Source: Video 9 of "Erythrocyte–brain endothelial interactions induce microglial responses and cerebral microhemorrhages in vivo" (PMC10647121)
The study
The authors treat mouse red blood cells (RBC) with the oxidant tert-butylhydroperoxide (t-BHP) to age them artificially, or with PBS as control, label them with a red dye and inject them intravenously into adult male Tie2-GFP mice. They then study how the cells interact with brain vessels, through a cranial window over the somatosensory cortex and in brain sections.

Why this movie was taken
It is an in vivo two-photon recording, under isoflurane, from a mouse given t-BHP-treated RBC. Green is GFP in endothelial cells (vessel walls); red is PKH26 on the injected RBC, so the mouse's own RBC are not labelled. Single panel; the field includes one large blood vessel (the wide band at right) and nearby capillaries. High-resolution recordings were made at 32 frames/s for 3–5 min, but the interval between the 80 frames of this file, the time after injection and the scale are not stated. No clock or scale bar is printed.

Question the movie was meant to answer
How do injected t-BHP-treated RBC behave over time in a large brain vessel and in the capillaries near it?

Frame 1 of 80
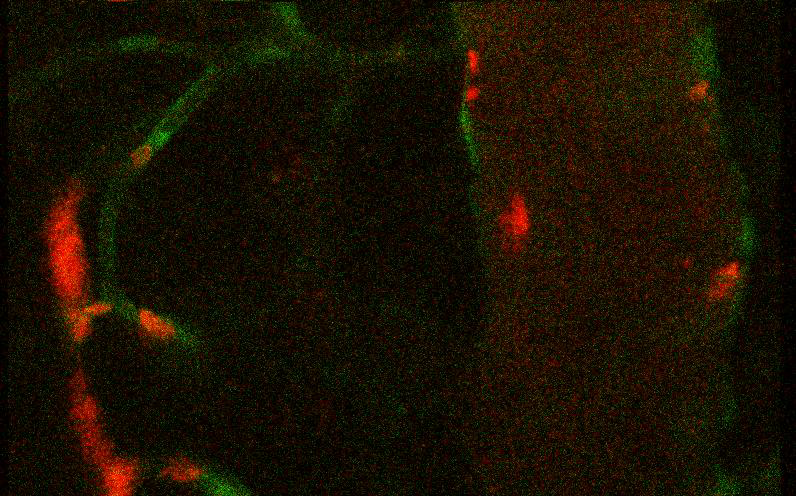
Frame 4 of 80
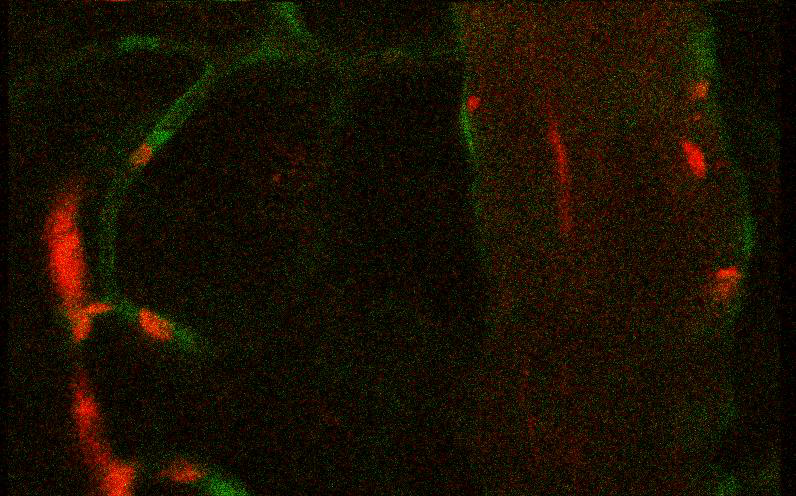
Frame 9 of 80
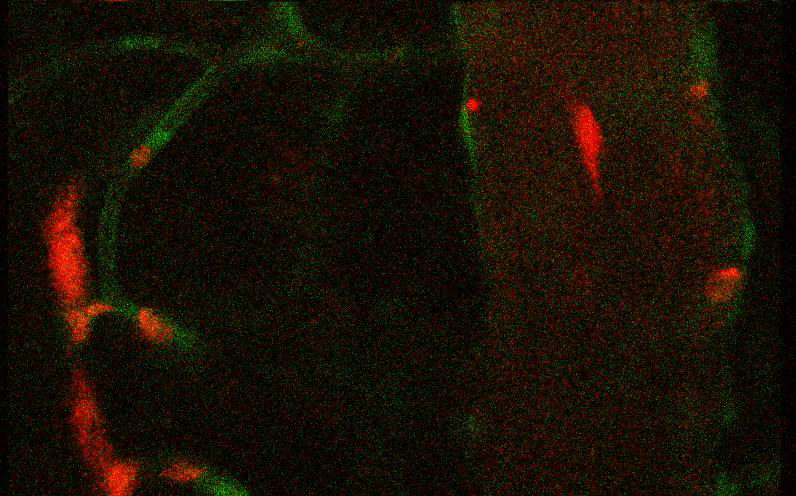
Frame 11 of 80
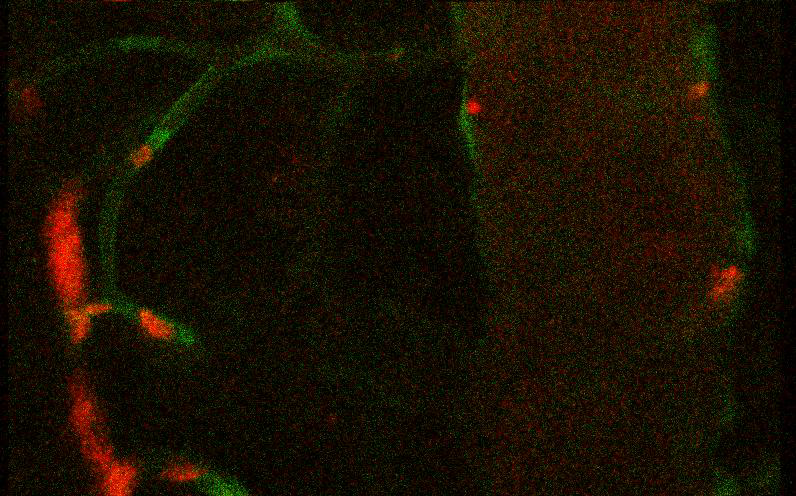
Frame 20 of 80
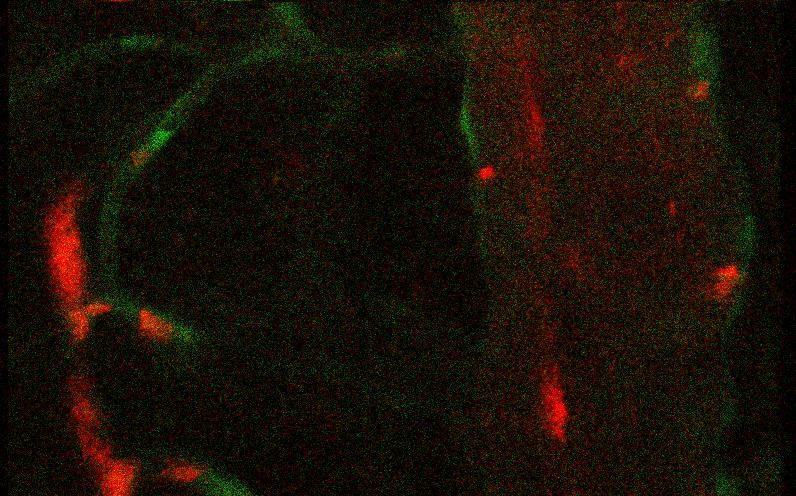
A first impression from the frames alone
Packed columns look almost purely labelled although labelled cells are sparse in the blood. Seen: PKH26 fills both columns nearly continuously through the movie, with few dark gaps, while the large vessel often carries no bright labelled cell in a frame. Established: native red cells are unlabelled and should far outnumber injected ones. Inference: a capillary that simply stopped flowing would trap a mixture rich in dark native cells. Near-continuous label implies selective build-up: labelled cells sticking to each other, a pre-formed aggregate lodging, repeated capture at one site, or concentration of membrane inside a phagocyte or the vessel wall. The upper column also ends without a visible GFP vessel continuing from it, so a dive out of plane or an extravascular position is possible. Weak GFP alone does not show an extravascular position, because cells also pass through the faintly outlined thin segment. Blur could hide single dark cells.

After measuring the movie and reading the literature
Two capillary plugs made mostly of injected cells
In one mouse given oxidised, dyed red cells, two small brain vessel segments are packed mostly with dyed cells although such cells are rare in the blood flowing nearby, which suggests enrichment of the damaged cells rather than a simple stop of ordinary blood; how it arose was not seen.

Two columns, in one field of one mouse, stay red and motionless for all 80 frames. What cannot be tested comes first: native red cells carry no label here, there is no z-stack, and neither plug is seen forming. No labelled cell arrived at them during the movie (0 of 80 frames in the limb and sampled curved capillary).

What is seen is an imbalance. Along a 328-pixel centre line, 88% of the length is above a quarter of peak red, in runs of 159 and 129 pixels with one clear dark gap. The core of the upper column is almost flat and by area holds roughly 8-15 labelled cells. In flow, labelled cells are sparse: bright objects cover 0.9% of the large vessel, and a labelled cell shows in 7 of 80 frames in the top capillary. The evidence is weaker for the lower column, which is dim and breaks up at half of peak. Three other capillary stalls in the field are only about one to two cells in size.

The first reader's statement that the upper column lacks a GFP vessel is wrong. Averaging reveals one, and a limb joining it to the curved capillary. Red is offset from that green, so a wall or perivascular share is possible.

Could mixed blood simply have stopped? In a one-dimensional simulation, labelled fractions of 3-7% never gave a 150-pixel run, and 50% gave one in at most 9% of trials. The dose predicts a few percent. This supports enrichment, not purity: a plug with 50-80% labelled cells also fits, the columns are wider than one capillary and out of focus, and the measured fill just misses the simulation's 90% criterion. In the single PBS movie labelled cells are commoner in flow, yet only two single-cell-sized stalls appear.

The cause is inferred. One-by-one lodging of stiff, PS-exposing cells is the simplest reading; the authors name both properties. Small pre-formed clumps, a concentrated first pass and phagocyte uptake remain open.

Shorter trains occur in 2 of 5 other movies, both of one field (Videos 3 and 4). The paper pictures filled capillaries in Figs 2C, 3E and 4G and mentions dramatic stalls, but I found no analysis of plug composition; Fig S3 could not be opened. Easy trapping of dense sickle cells is already described. This is a new instance of a known kind, from two plugs.

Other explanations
1. Small pre-formed clumps (from treatment, labelling spins or PS adhesion) lodging whole: about 20%. For: label-rich composition. Against: retro-orbital cells cross the lung first (established anatomy), which should catch clumps of about 10 cells. Not tested: clump size in flow was not measured.
2. First-pass bolus with a transiently high labelled fraction when the branch stopped: about 10%. Untested, since no recording at injection. Even a steady 50% gives such a run in 9% of simulated trials or fewer.
3. Dye or membrane concentrated in a phagocyte, vessel wall or perivascular space: about 12%. For: red is offset 5-15 px from green, and fixed tissue shows microglia around extravasated RBC. Against: vessel-shaped columns joined to labelled branches and a GFP limb. Untested: no Iba1 or basement membrane stain here.
4. A mixed plug at the circulating ratio, with dark cells hidden by blur or by a multi-cell width: about 5%. Some hidden native cells are likely; a 3-10% labelled plug does not fit the profile.
Remaining about 3%: other. Display scaling and saturation do not make the columns.

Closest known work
NEAREST OPENED: PMC10647121 (source): same kind of plug pictured and called dramatic stalls; composition against flow not analysed in what I read.
PMC3033152 (opened at passages): review stating that dense sickle cells might be trapped easily in post-capillary venules and promote obstruction, and that damaged dense cells expose PS. Same principle of preferential trapping; differs in disease and vessel bed, and the passages count no labelled fraction. What is left as new: only the label-to-flow contrast in 2 plugs of oxidised cells in brain.
PMC8365766 (opened at passages): PS and ROS mediate uptake of t-BHP RBC by brain endothelium; no plug composition in those passages.
PMC8113687 (opened at passages): artificial network measuring deformability and adhesiveness together; no labelled mixture in those passages.
Search abstracts only: PMC3577872 and PMC4364016 (PS-exposing red cells adhere to the vessel wall); PMC8917159 (computed effect of reduced deformability in capillary networks); PMC3561179 (sequestration of Plasmodium-infected red cells in placenta).

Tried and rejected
Extravascular position argued from a missing GFP vessel: rejected, averaging shows the vessel and limb; a partial wall or perivascular share is not excluded. Saturation or display scaling: rejected. Ongoing capture: looked for, 0 of 80 frames in limb and sampled curved capillary, while the same detector found 7 frames in the top capillary. Mixed train at the circulating ratio: rejected by a simplified simulation, under the limits given. Near-pure label: not established; 50-80% labelled also fits. Absolute scale: not fixed, sizes are in pixels. Counting individual cells in the columns: not possible at this focus.

